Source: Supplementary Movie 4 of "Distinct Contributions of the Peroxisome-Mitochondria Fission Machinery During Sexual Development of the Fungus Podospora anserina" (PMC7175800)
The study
The authors delete FIS1 or DNM1, genes for proteins known from other organisms to act in the division of both organelles (Fis1 is a membrane receptor for the dynamin-related protein Dnm1 in yeast), and examine peroxisomes and mitochondria in growing hyphae and during sexual development.

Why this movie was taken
It is the Δfis1 part of the live description of both organelles in vegetative hyphae; another movie shows the wild type with the same markers. Colonies were grown for 24 h at 27°C on agarose medium and imaged live by confocal microscopy, with all channels collected simultaneously. Left: MTS-mCherry (red), a mitochondrion-targeted protein. Centre: FOX2-GFP (green), a peroxisomal enzyme tagged at its own locus. Right: both merged with bright field. Two hyphal branches, upper and lower, are in view. The printed clock is in min:sec and runs from 0 to 05:01 (238 frames, so about 1.3 s apart if evenly spaced). Scale bar 5 µm.

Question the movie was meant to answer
In growing hyphae lacking FIS1, what do mitochondria and peroxisomes look like, where are they, and how do they move over time?

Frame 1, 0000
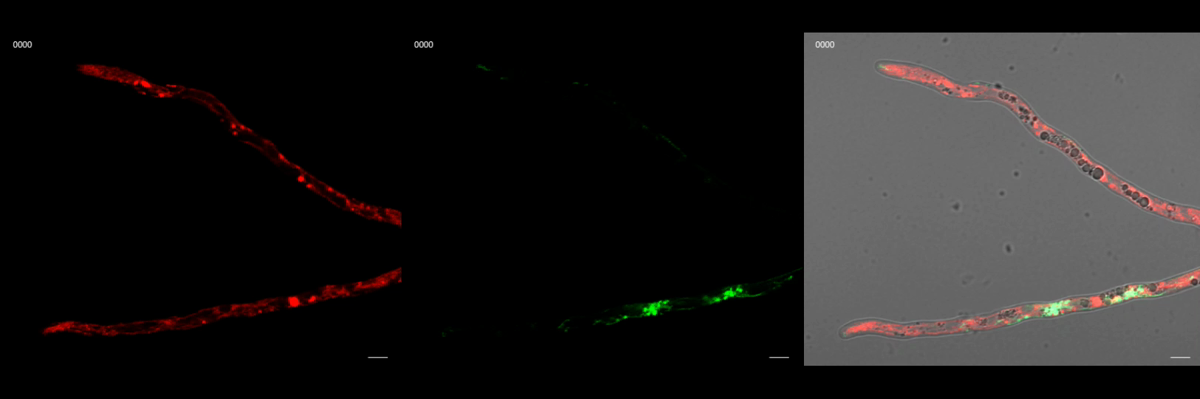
A growing hypha extends at its tip, fed by cytoplasm and organelles moving along the tube behind it. Mitochondria supply ATP, while peroxisomes house fatty-acid β-oxidation, including the FOX2 enzyme. Both form dynamic populations that grow, divide and travel on the cytoskeleton. In yeast, Fis1 on the organelle membrane helps recruit Dnm1, which constricts and cuts it. Without FIS1, division should falter, leaving longer, fewer organelles that may be harder to distribute; the movie tests what form they take and whether they still move.

At the start, mitochondria occupy both hyphae right into the apices. MTS-mCherry shows lengthwise strands mixed with bright lumps, including a large one between the lower hypha's two peroxisome masses; these could be swollen mitochondria or tight clumps. Peroxisomes are shared out very unevenly: the lower hypha packs FOX2-GFP into two subapical clusters with thin threads alongside, whereas the upper has only faint, slender streaks. The threads fit impaired fission, but one confocal plane may miss organelles, and comparison with wild type is needed. Rows of dark round bodies, probably vacuoles or lipid droplets, exclude both markers and crowd the mitochondria around them. Motility cannot be judged yet.

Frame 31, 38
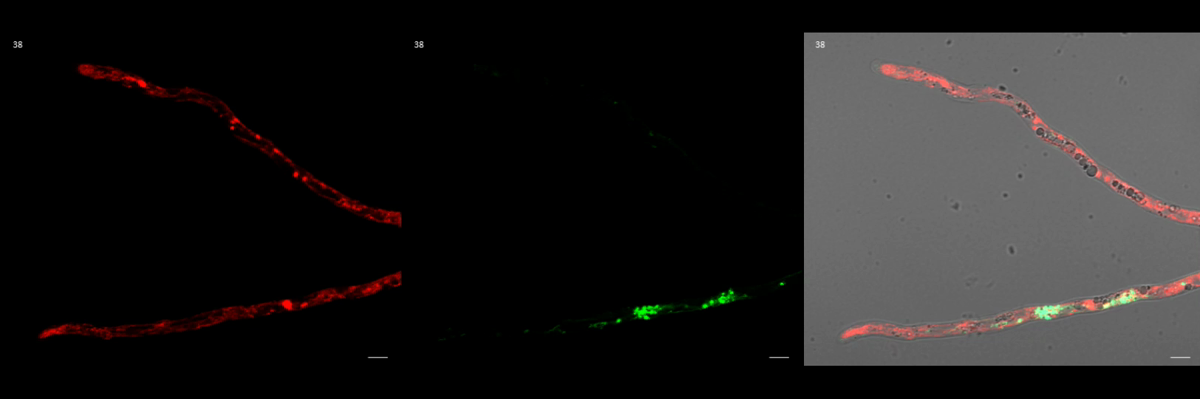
Both organelle populations remain mobile without Fis1, but mostly as a slow common stream rather than long individual runs. The whole field, including a particle stuck to the upper hypha's wall, slides about 1 µm away from the tips, so motion is best judged against the wall. On that basis each apex extends nearly 2 µm in 38 s, while the front FOX2-GFP cluster, the large mitochondrial lump and the upper hypha's dark bodies advance 2 µm or slightly more without scattering. Cytoplasmic flow accompanying tip growth probably carries them together. A smaller MTS-mCherry body already follows the lump as a separate neighbour 4–5 µm behind.

Some peroxisomes move independently. A round one edges about 2 µm ahead of the rear cluster between 12 and 25 s, then pauses relative to it, suggesting intermittent cytoskeletal transport. The clusters now look more granular, containing many round peroxisomes, so peroxisomes are not uniformly elongated.

In the upper hypha, a thick, bright mitochondrion about 15 µm behind the apex stays nearly in place and keeps changing shape: two lumps become joined within seconds, then by about 30 s it is a strand with a swollen end. This could be remodelling or linking of close neighbours; one plane cannot separate these.

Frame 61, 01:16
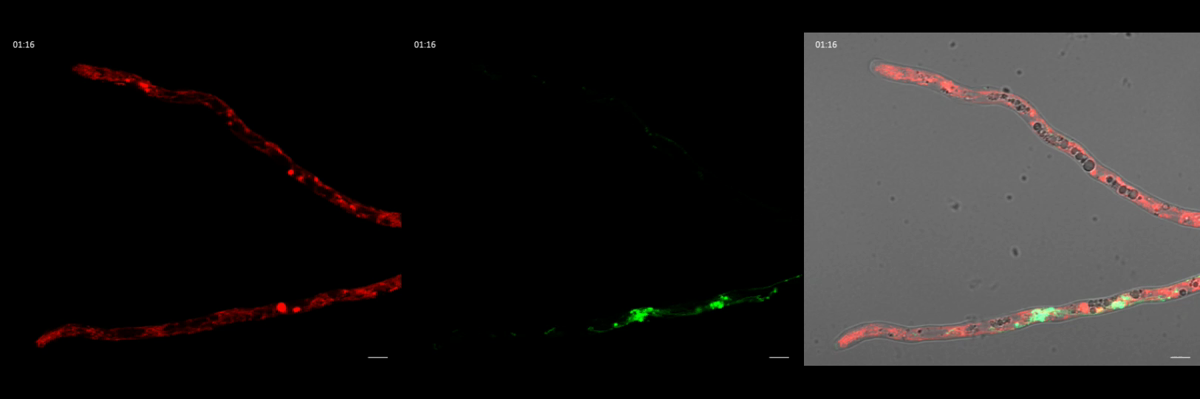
Both hyphae grow, and their organelles stream forward with them. Relative to the wall, the lower apex extends about 2.4 µm and the upper about 1.3 µm, while the front FOX2-GFP cluster advances about 2 µm and the large mitochondrial lump and upper dark bodies about 2.5 µm. In the lower hypha the clusters hold a nearly constant distance behind the tip, favouring bulk carriage in cytoplasm that follows growth, although slow motor-driven transport could look alike. In the upper hypha the contents move faster than the tip.

Peroxisome arrangement changes more. The front cluster stays compact, whereas the rear one shrinks and, late in the interval, FOX2-GFP threads and dots appear farther back. Peroxisomes may be spreading out of the rear cluster, but sharper hyphal outlines and vacuole-like bodies show that focus shifted, perhaps exposing threads already there.

The smaller MTS-mCherry body still follows the lump, and its gap narrows to about 3.7 µm, so the two are separate neighbours rather than products of a division seen here. In the upper hypha, the thick mitochondrion becomes waisted by about 01:08–01:16, with a second bulge behind the first. This looks like a constriction without complete separation, which shows that narrowing does not need Fis1, unless two bodies merely overlap.

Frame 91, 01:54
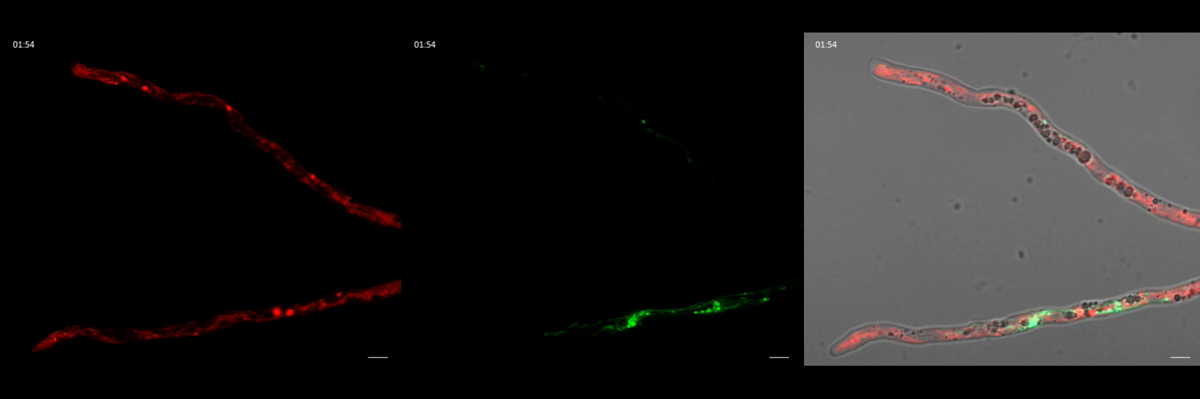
Slow, joint carriage continues in both hyphae. Relative to the wall, the lower apex gains about 2.5 µm and the upper about 1.6 µm, while the paired mitochondrial bodies, the front FOX2-GFP cluster and the upper dark bodies advance roughly 2.5–3 µm. The pair draws slightly closer, to about 3.2 µm, and its contrast in size lessens, probably because focus shifts; the two still look like neighbours travelling together.

Peroxisomes coexist as dots, clusters and long threads. Lengthwise FOX2-GFP filaments become clearer on both sides of the front cluster, and discrete spots remain within and behind the rear one. The filaments fit weak fission, but focus may simply have exposed them. In the upper hypha, one peroxisome spot brightens from about 01:22 and a thread several micrometres long lies behind it by 01:34. The spot advances about 3 µm with the dark bodies, so it rides the same cytoplasmic flow rather than being tethered.

In the upper hypha, the waist in the thick mitochondrion fills in just after 01:16, then a smaller body separates from its rear by about 01:29. An abrupt focus change at about 01:31 follows, and round MTS-mCherry bodies farther back vanish, so neither this separation nor their loss can be taken as fission or remodelling.

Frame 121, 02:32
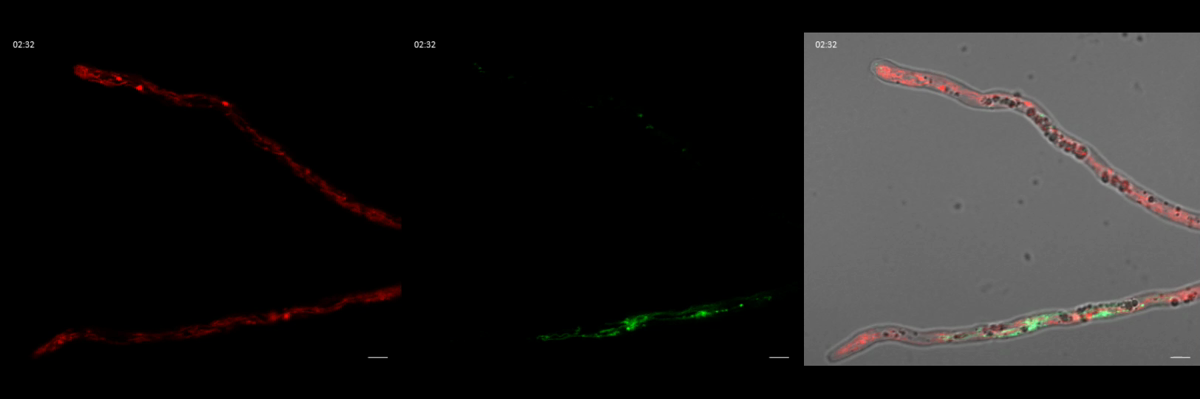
Tipward carriage keeps its pace in both hyphae. Relative to the wall, the paired mitochondrial bodies advance about 2.5 µm with their spacing kept near 3.2 µm, the front FOX2-GFP cluster about 2 µm, and the lower apex about 2.5 µm. In the upper hypha, the dark bodies move about 2.7 µm although the apex extends only about 1.3 µm, so cytoplasm there flows faster than the tip grows and must be packing in behind it.

The upper hypha's bright peroxisome spot travels about 3 µm with those dark bodies. Long forms persist there too: between about 02:07 and 02:19 a FOX2-GFP thread several micrometres long is again clear behind the spot, then fades into separate dots. It could be one undivided tubule or an aligned row. In the lower hypha, threads reach ahead of the front cluster, but the foremost part of the tip stays mitochondria-rich and almost free of FOX2-GFP.

Round MTS-mCherry bodies return in the upper hypha around 02:13, then disappear again, which strengthens the focus explanation. A similar shift probably dims the paired bodies and thins the rear peroxisome cluster by 02:32; no division is visible.

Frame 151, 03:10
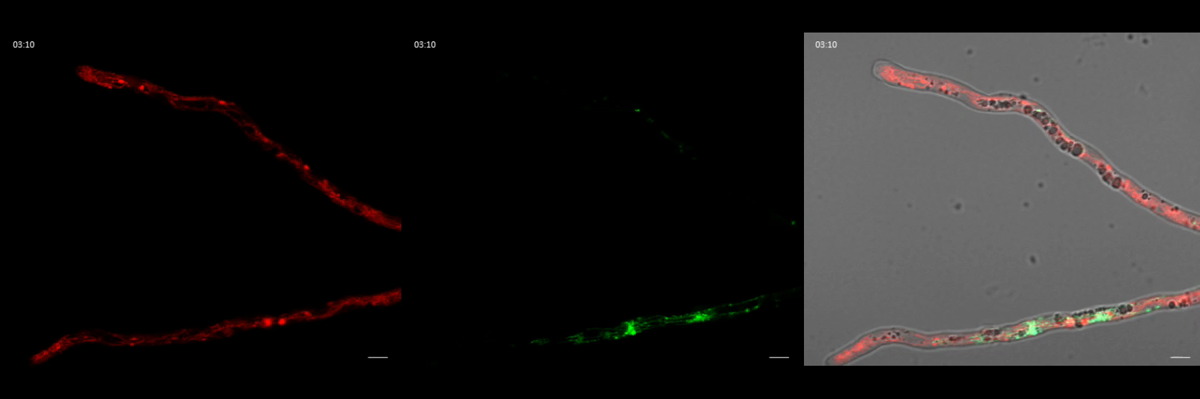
Tipward carriage continues at a steady pace, and the two mitochondrial bodies behave as stable neighbours. They dim until about 02:38, then return as two rounded MTS-mCherry bodies, the front one slightly larger, having advanced about 2.7 µm relative to the wall with their spacing of roughly 3–3.5 µm kept. Their return confirms that the earlier dimming came from focus; neither divides nor fuses. Behind them, a long mitochondrial strand curving through the hypha persists for most of the interval, so elongated and rounded forms coexist in the same cytoplasm without Fis1.

The front FOX2-GFP cluster advances about 2 µm and looks more compact, though refocusing could explain that. Threads still flank it, and peroxisomes remain almost absent from the foremost tip, which keeps extending and now reaches the edge of view.

In the upper hypha, the dark bodies drift about 2.5 µm tipward while the apex gains only about 1 µm and becomes rounder and broader, with a mitochondria-poor cap about 3 µm deep. Tip extension there is slowing while its supply continues. The bright peroxisome spot moves about 2.5 µm with this flow, and another appears far behind it at about 03:08, either arriving or coming into focus.

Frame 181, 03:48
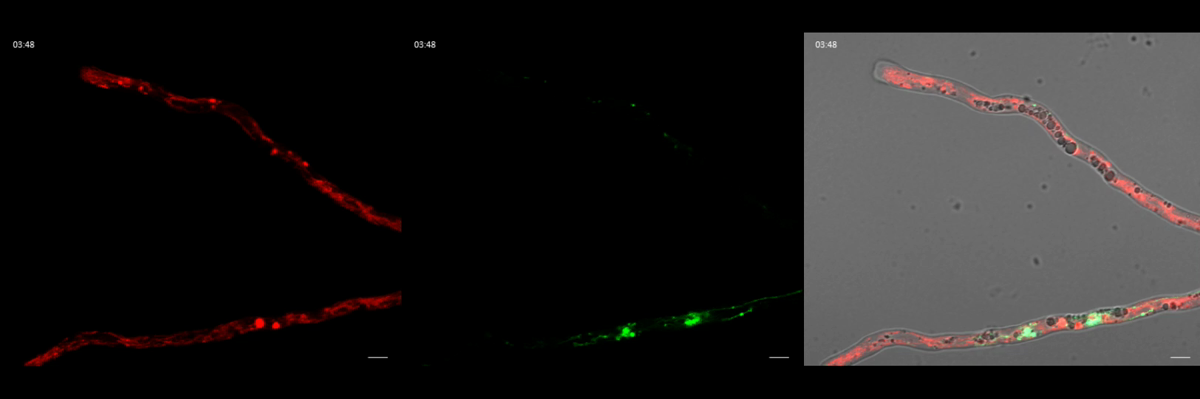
Peroxisomes can still make sustained tipward runs without Fis1. In the upper hypha, the FOX2-GFP spot first noted far behind at 03:10 travels about 9 µm toward the apex, slowly at first, then at roughly 0.3 µm/s from about 03:25 to 03:42. Nearby vacuole-like bodies advance only about 2–3 µm, so bulk flow alone is unlikely. It may ride cytoskeletal motors, and in other fungi peroxisomes hitchhike on early endosomes (PMC5176036). Yet it is about tenfold slower than the 2.9 µm/s averaged by moving wild-type Podospora peroxisomes at 37°C (PMC12427119), so this may be hindered or different transport. The run also shows the spot was arriving, not merely coming into focus.

The lower hypha keeps its common carriage: the paired mitochondrial bodies and rear peroxisome cluster move about 2.5 µm, the front cluster about 1.5 µm. The pair, now about 4 µm apart, still neither fuses nor divides. A FOX2-GFP thread over 10 µm long stays unbroken behind the rear cluster from about 03:23, with beads along it, favouring a true tubule over an aligned row.

The upper apex changes form: it flattens and broadens by 03:48 and extends under 1 µm. Mitochondria stop advancing there, leaving a clear cap nearly 4 µm deep, so polarised growth at a single point is probably failing.

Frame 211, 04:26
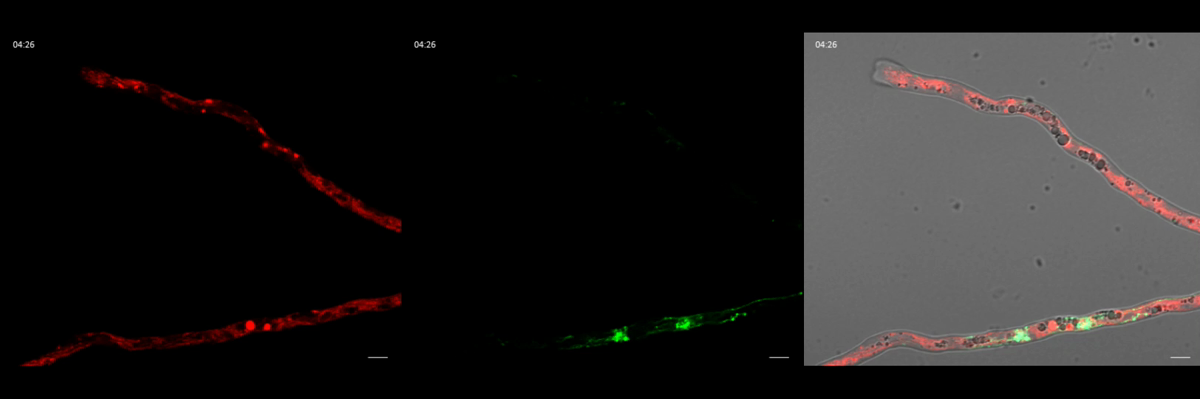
The upper hypha's tip begins to fork. Its flattened apex dimples at about 04:07 and shows a clear notch between two lobes by 04:26, so one growing point is giving way to two. The lobes extend only about 0.5 µm and hold few mitochondria, which stop behind a cap about 4.5 µm deep. Dark bodies and round mitochondria farther back still stream 3–4 µm tipward, while those just behind the tip move about 1.5 µm. The flow therefore slows and packs as it nears the stalled apex. Whether this backlog causes the split, or both follow from losing a single apical growth centre, is a guess.

In the lower hypha, the paired mitochondrial bodies, rear peroxisome cluster and front FOX2-GFP cluster all advance about 2.5–3 µm. The pair keeps its spacing near 4 µm, neither fusing nor dividing.

Peroxisomes make no further clear long run. The upper hypha's bright spot moves about 2.5 µm with the flow before dimming by about 04:20, probably by leaving focus. Behind the lower hypha's rear cluster, the long FOX2-GFP thread remains unbroken, which again favours a tubule. A shorter beaded strand lies beside it; from about 04:22 a round bead stands just behind its end. A blurred body was there before, so refocusing could explain this as well as fission.

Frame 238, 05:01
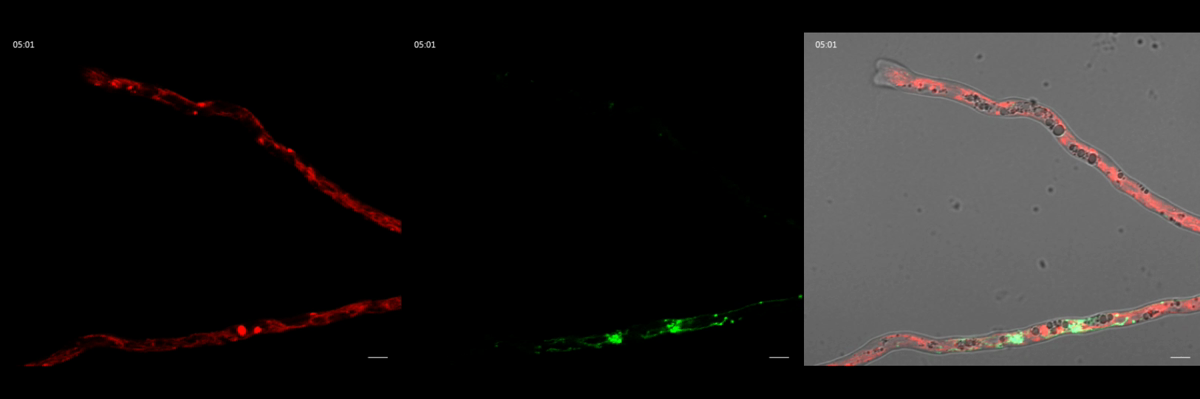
Tip splitting in the upper hypha is now plain: two rounded lobes flank a deep notch, and the apex has broadened from about 4 to 7 µm. The lobes advance only about 0.5 µm and stay nearly free of mitochondria, whose front holds about 5 µm behind them, while dark bodies farther back still stream about 3 µm tipward. Dichotomous branching is the simplest reading, although the lobes are still short.

In the lower hypha, the paired mitochondrial bodies and rear peroxisome cluster advance nearly 3 µm and the front FOX2-GFP cluster about 2 µm. The mitochondrial pair still neither fuses nor divides. FOX2-GFP threads now reach farther ahead of the front cluster, with a separate faint spot beyond them from about 04:38; peroxisomes may be advancing past the cluster, or refocusing may expose ones already there. Behind the rear cluster, the long beaded thread is still continuous, and the round bead beside the shorter strand now lies about 2 µm from its end, a possible but unproven fission product.

Overall, Δfis1 hyphae keep both organelles moving tipward and deliver mitochondria to the growing lower tip, while peroxisomes remain unevenly distributed, as clusters, dots and threads. Mitochondria change shape and appear to constrict, but no unambiguous fission appears in five minutes.

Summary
Growing hyphae need organelles carried toward their tips, and division normally helps keep them small and well distributed. Without Fis1, mitochondria still formed strands and round bodies, while peroxisomes formed clusters, dots and threads. The whole field slid about 9 µm toward the hyphal bases, carrying particles in the medium and one stuck to the wall, so motion is given relative to the wall. From 0000 to 05:01, the lower hypha's large mitochondrial body and rear FOX2-GFP cluster moved about 20 µm tipward and the front cluster about 17 µm. Its apex grew about 3.6 µm/min, turned and left the field shortly after 03:10. A second, smaller mitochondrial body, separate from the start, travelled with the first without visible fusion or division.

In the upper hypha, vacuole- or droplet-like bodies moved about 22 µm tipward while the apex extended only about 8 µm, slowing from nearly 3 to about 1 µm/min or less. From about 03:10 to the end that apex broadened, flattened and split into two lobes. One peroxisome ran about 9 µm tipward between 03:10 and 03:48.

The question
The movie answers it largely. Mitochondria fill most of both hyphae as strands and lumps (0000, 01:16, 03:48), and a thick one in the upper hypha changes shape and becomes waisted (01:08–01:16). Peroxisomes concentrate in two subapical clusters in the lower hypha, with threads and dots around them, and are sparse in the upper; the foremost tips hold few. Both organelles stream tipward at about 4 µm/min, and at least one peroxisome runs faster, at roughly 0.3 µm/s (03:25–03:42). One thread over 10 µm long stays unbroken from 03:23 to the end, favouring a true tubule. No unambiguous fission appeared, but focus changes (01:31, 02:32) make this weak evidence.

The companion wild-type movie shows peroxisomes as small dots spread along the hyphae, including near the tips: the two fullest 5 µm stretches hold about 16–23% of the FOX2 signal, against 38–56% in the lower Δfis1 hypha. A second Δfis1 recording also shows clusters and long threads. Clustering and elongation therefore probably result from losing FIS1, although few hyphae are compared. Large spherical mitochondria and dense networks are also reported when FIS1 or DNM1 is missing in this fungus (PMC12427119).

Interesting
1. The upper tip forks while internal bodies keep streaming toward it, and the mitochondrial front halts as the apex extends ahead, leaving a clear cap about 5 µm deep (03:48, 04:26, 05:01). The fork is clear, its cause unknown: normal apical branching, the mutation or light stress are possible. Imaging longer at lower laser power, with a Spitzenkörper or actin marker and wild-type controls, would test this.

2. The two peroxisome clusters converge, from about 20 to 15 µm apart. The front one may be tethered or driven differently. In Ustilago, peroxisomes drift slowly poleward by a myosin-5-dependent process when endosome transport fails (PMC4895713); whether that applies here is a guess. Z-stacks, with microtubule or actin inhibitors, would separate flow from tethering and motors.

3. Two mitochondrial bodies, about 2.5 and 1.7 µm wide, travel 3–5 µm apart throughout. They could be swollen mitochondria or compact aggregates, perhaps linked. Their persistence is fairly certain, their nature unknown. Electron microscopy, a membrane-potential dye and photobleaching would test structure, function and continuity.

